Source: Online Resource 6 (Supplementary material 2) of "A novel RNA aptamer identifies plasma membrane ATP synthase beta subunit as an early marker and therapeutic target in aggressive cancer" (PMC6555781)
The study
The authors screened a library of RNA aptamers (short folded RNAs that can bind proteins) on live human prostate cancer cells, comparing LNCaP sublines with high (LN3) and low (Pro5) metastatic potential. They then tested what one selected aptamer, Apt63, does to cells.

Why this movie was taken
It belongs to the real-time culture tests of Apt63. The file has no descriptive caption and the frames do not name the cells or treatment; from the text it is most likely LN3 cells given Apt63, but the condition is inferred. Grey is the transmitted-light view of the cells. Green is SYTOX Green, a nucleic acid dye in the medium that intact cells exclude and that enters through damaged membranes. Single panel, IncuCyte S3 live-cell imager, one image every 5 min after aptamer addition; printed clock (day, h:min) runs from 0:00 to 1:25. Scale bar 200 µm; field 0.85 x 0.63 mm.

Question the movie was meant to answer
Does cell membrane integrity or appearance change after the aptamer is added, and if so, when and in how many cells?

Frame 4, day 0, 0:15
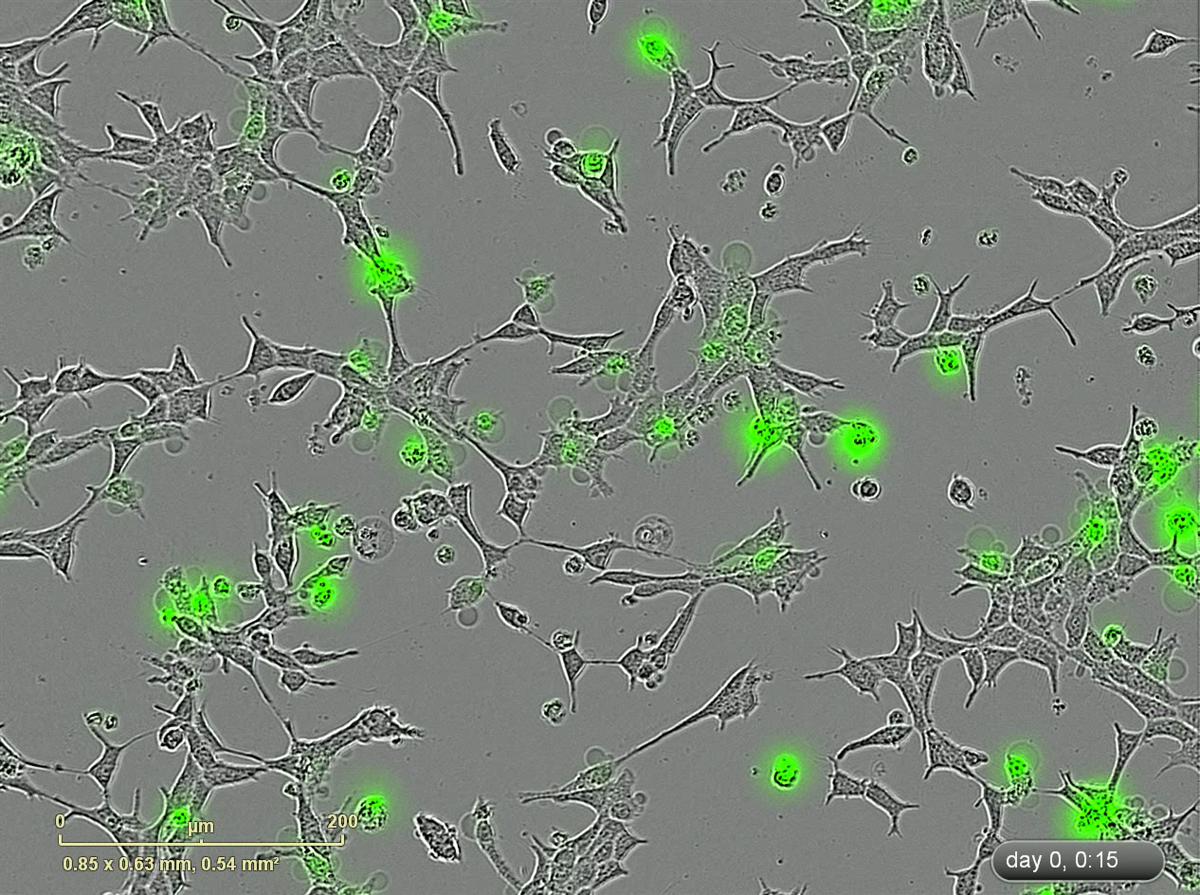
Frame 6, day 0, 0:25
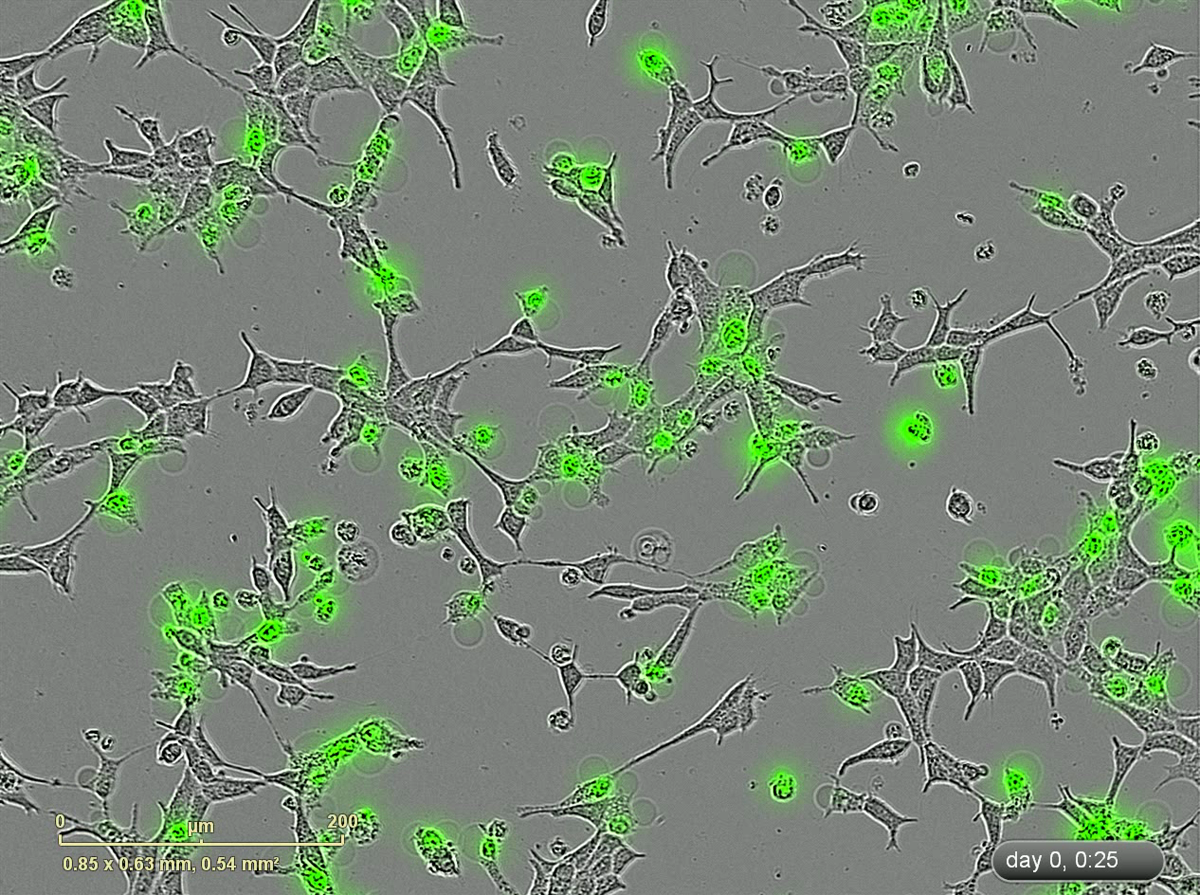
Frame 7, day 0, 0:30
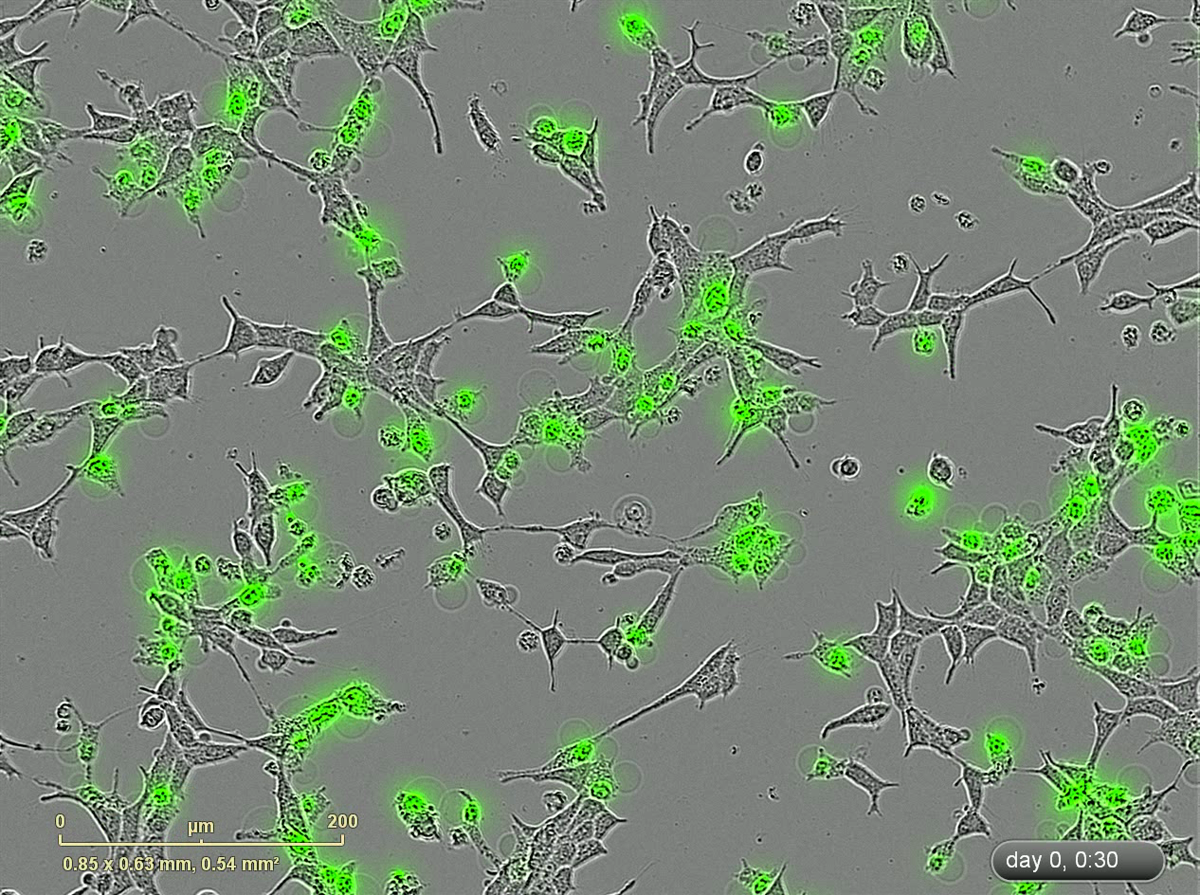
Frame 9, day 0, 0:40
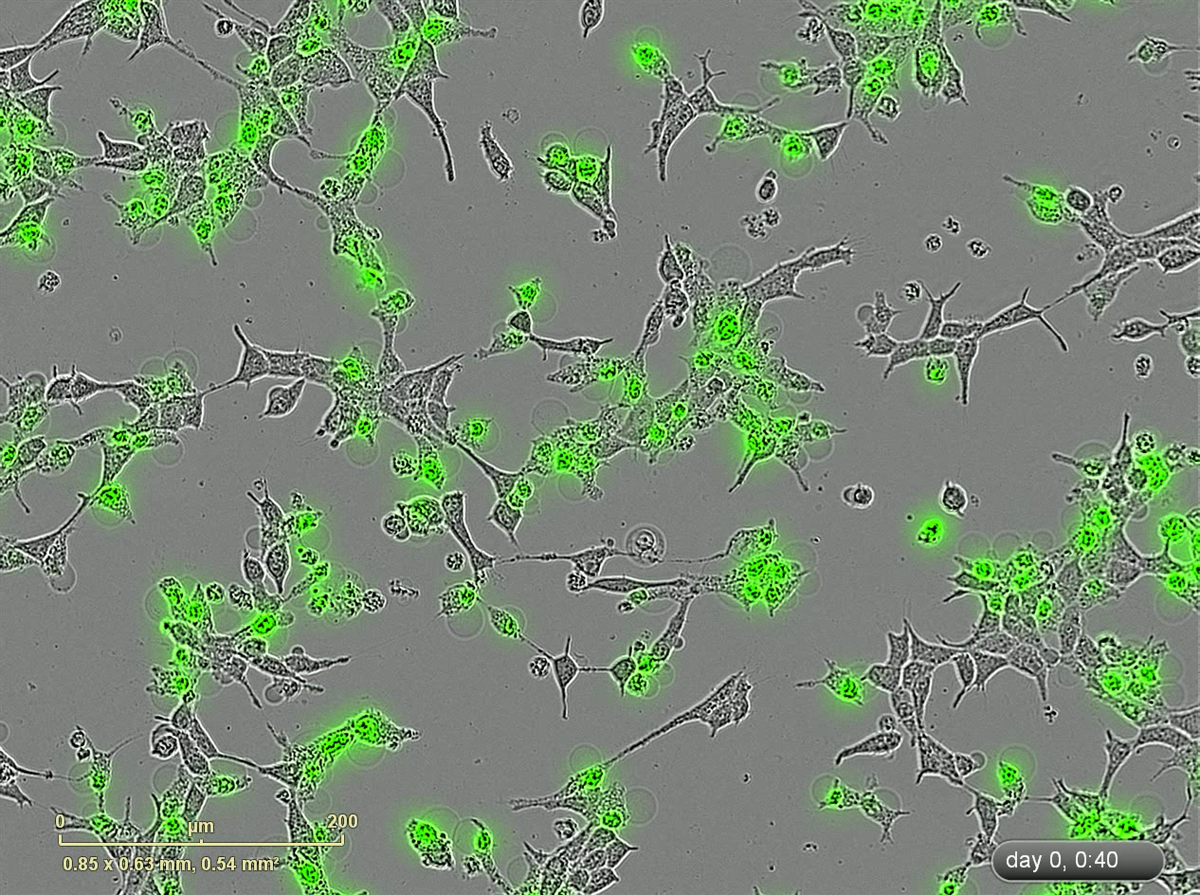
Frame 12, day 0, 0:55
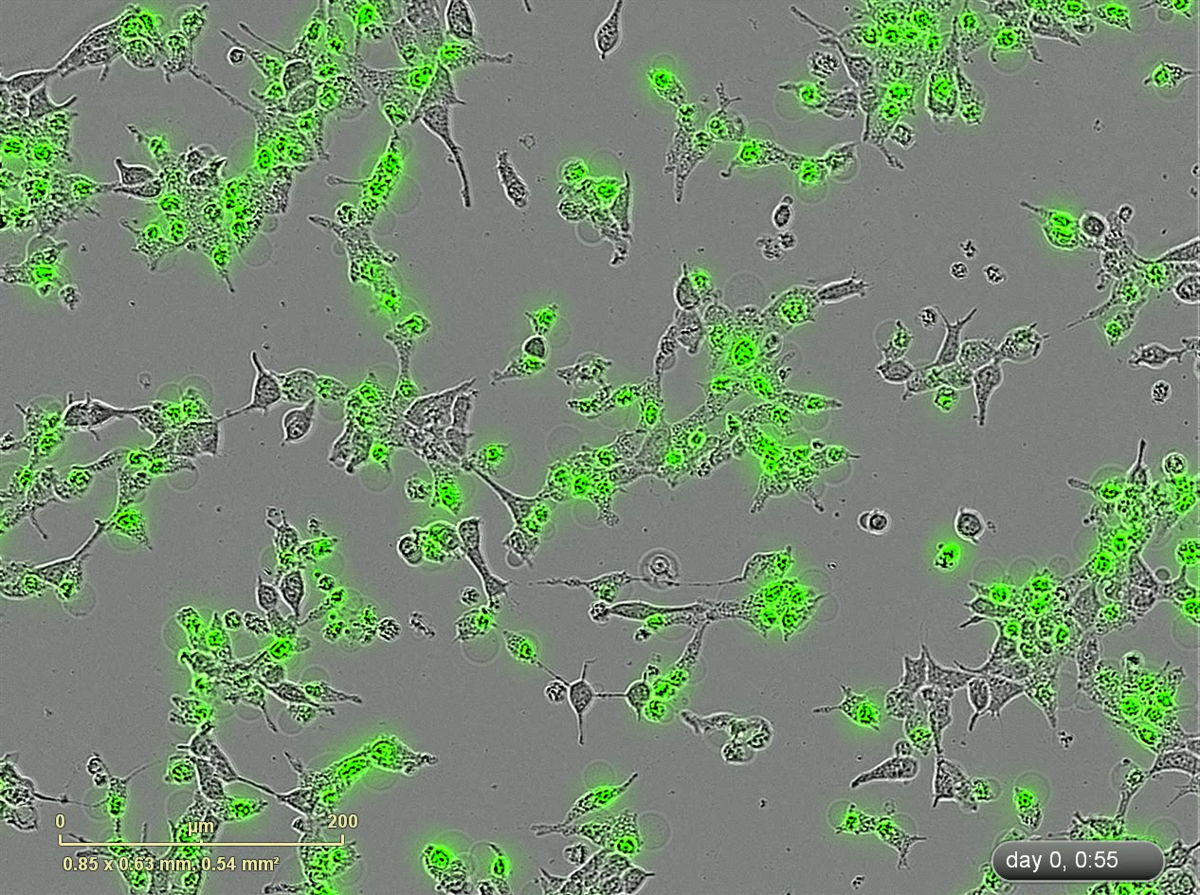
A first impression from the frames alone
The route to leakage appears to change with time: early cells bleb and leak while spread, many later cells contract and round before leaking. Seen: in roughly the first 25 min most newly leaky cells keep their spread outline, put out large pale blebs and stain over the nucleus. From about frame 9, many cells that had resisted first become compact, smooth and dark-edged, withdraw processes, and only later turn granular and take up SYTOX (arcade cells, lower-centre process, teardrop cell). A contracted, smooth phase lasting one to several frames does not fit simple passive osmotic swelling. Inference: late cells may still have ATP and actomyosin tension while their adhesions fail (a sublethal response), whereas early cells lose volume control at once. Loss of mechanical support from dead neighbours is an alternative. The change is not absolute, since some late cells stain without rounding.

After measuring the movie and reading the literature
Some late-dying cells round up before leaking
In one movie that appears to show an RNA aptamer killing prostate cancer cells, visible pulling-in or rounding before dye entry was scored in 15 of 41 late-leaking cells against 1 of 44 early ones (7 of 41 against 1 of 44 for clear cases only), while blebbing was about as common in both groups.

What could not be tested comes first. There is no untreated, dye-only or scrambled-aptamer movie, and nothing reports ATP, tension or adhesion. The cause of any early/late difference is therefore open.

The movie shows prostate cancer cells becoming permeable to a dye that intact cells exclude; its layout matches the LN3 + Apt63 stills of Fig. 3a. The first reader saw spread, blebbing leakage early and contraction before leakage late.

I registered the frames and timed dye entry in 180 nuclei: a burst at frames 5-6, then a broad wave to frame 16. I scored 102 shuffled, onset-aligned nuclei in two sets before unblinding; 85 were scoreable. Contraction or rounding preceded dye in 15 of 41 late cells and 1 of 44 early cells. Both sets show this (8/21 v 0/23; 7/20 v 1/21), and it survives merging neighbours into 60-px groups (13/30 v 1/29). The claim weakens when only clear cases count: 7/41 v 1/44 overall, but 2/20 v 1/21 in the greyscale set, and 6/30 v 1/29 by groups, p = 0.10. An automated area measure was null (rho -0.11, p = 0.18), though it recognised only one of eight visible examples. I had seen the movie, so bias is possible.

The contrast was also overstated. Of 41 late cells, 26 did not contract first, and blebbing was about as common late (20/41) as early (28/44). Arcade cells do round at frames 9-11, then balloon and bleb. The teardrop was already compact at frame 1. The lower-centre cell rounds one frame after its tail separates from a neighbour that was leaky 25 minutes before that separation.

My reading, an inference, is one swelling and blebbing death at different speeds, with attachment or anchoring failing visibly first in some late cells. Recoil fits the lower-centre cell, but as a general cause neighbour death is not supported: contraction-first late cells had no significant excess of stained neighbours (1.40 v 1.12, p = 0.54). A separate energised contraction stage stays possible and unmeasured.

In the passages, Fig. 3 and supplement pages examined, the paper reports dye uptake but not shape. Rounding, then blebbing, then SYTOX entry is documented for ExoU (PMC4111512). What remains new is a count in one field: a modest case of a known kind.

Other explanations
1. Separate sublethal contractile state in late cells (first reader's inference): about 15%. For: contraction precedes dye, 15/41 late v 1/44 early. Against: needs myosin/ROCK inhibition and ATP or calcium reporters, none available; 26/41 late cells do not contract first; blebbing not different (p = 0.19).
2. Time at risk, shape or general retraction in culture as the whole explanation: about 15%. For: late cells had longer to retract; no control movie; 5-min frames can hide short contractions. Against: same four-frame look-back in both groups; combined excess persists among free-edge nuclei (9/24 v 0/19), though there it rests on weak calls (1/24 v 0/19 clear).
3. Scorer bias or weak-call inflation producing most of the difference: about 10%. For: clear cases fail to repeat in set 2 (2/20 v 1/21), group-level p = 0.10, area measure null. Against: greyscale set still 7/20 v 1/21 with weak calls; arcade is obvious by eye.
4. Drift, focus or display artefact: under 3%; frames registered, arcade and process changes unmistakable.

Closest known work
Nearest, opened by passages: PMC4111512. Cells poisoned with the phospholipase ExoU lose focal adhesions, round up, then bleb, then take up SYTOX Green in time-lapse. Same: rounding, blebbing, dye order in living cells. Differs: agent, cell type, a tested lipid/cytoskeletal cause. Left as new here: only that, in one field of probable Apt63-treated LN3 cells, contraction first was scored more often in late- than early-leaking cells.
PMC4726729 (opened by passages): a pore-forming toxin causes fast ATP loss, swelling and blebbing within 1 h; no ordered rounding in the passages.
PMC10657445 (opened by passages): title and abstract say swelling activates NINJ1 to permeabilise the membrane; no contraction-first subset in the passages.
PMC3513597 (not opened, abstract only): oncosis review, swelling leading to blebbing and rupture.
PMC6555781 (source, opened by passages): not reported.

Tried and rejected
Fixed-disc coverage: null, insensitive. Voronoi area: null, found 1 of 8 visual positives. Stained-neighbour count: no difference, p = 0.54. Clear cases in set 2 (2/20 v 1/21), in the free-edge half (1/24 v 0/19) and by 60-px groups (6/30 v 1/29, p = 0.10): not significant. Bleb frequency: no difference. Searches 13-16, 19, 20, 26-28 (titles and abstracts, open papers only) found no early/late split after surface ATP synthase targeting. Not runnable: control movie, myosin/ROCK inhibition, ATP or calcium reporters, second scorer.

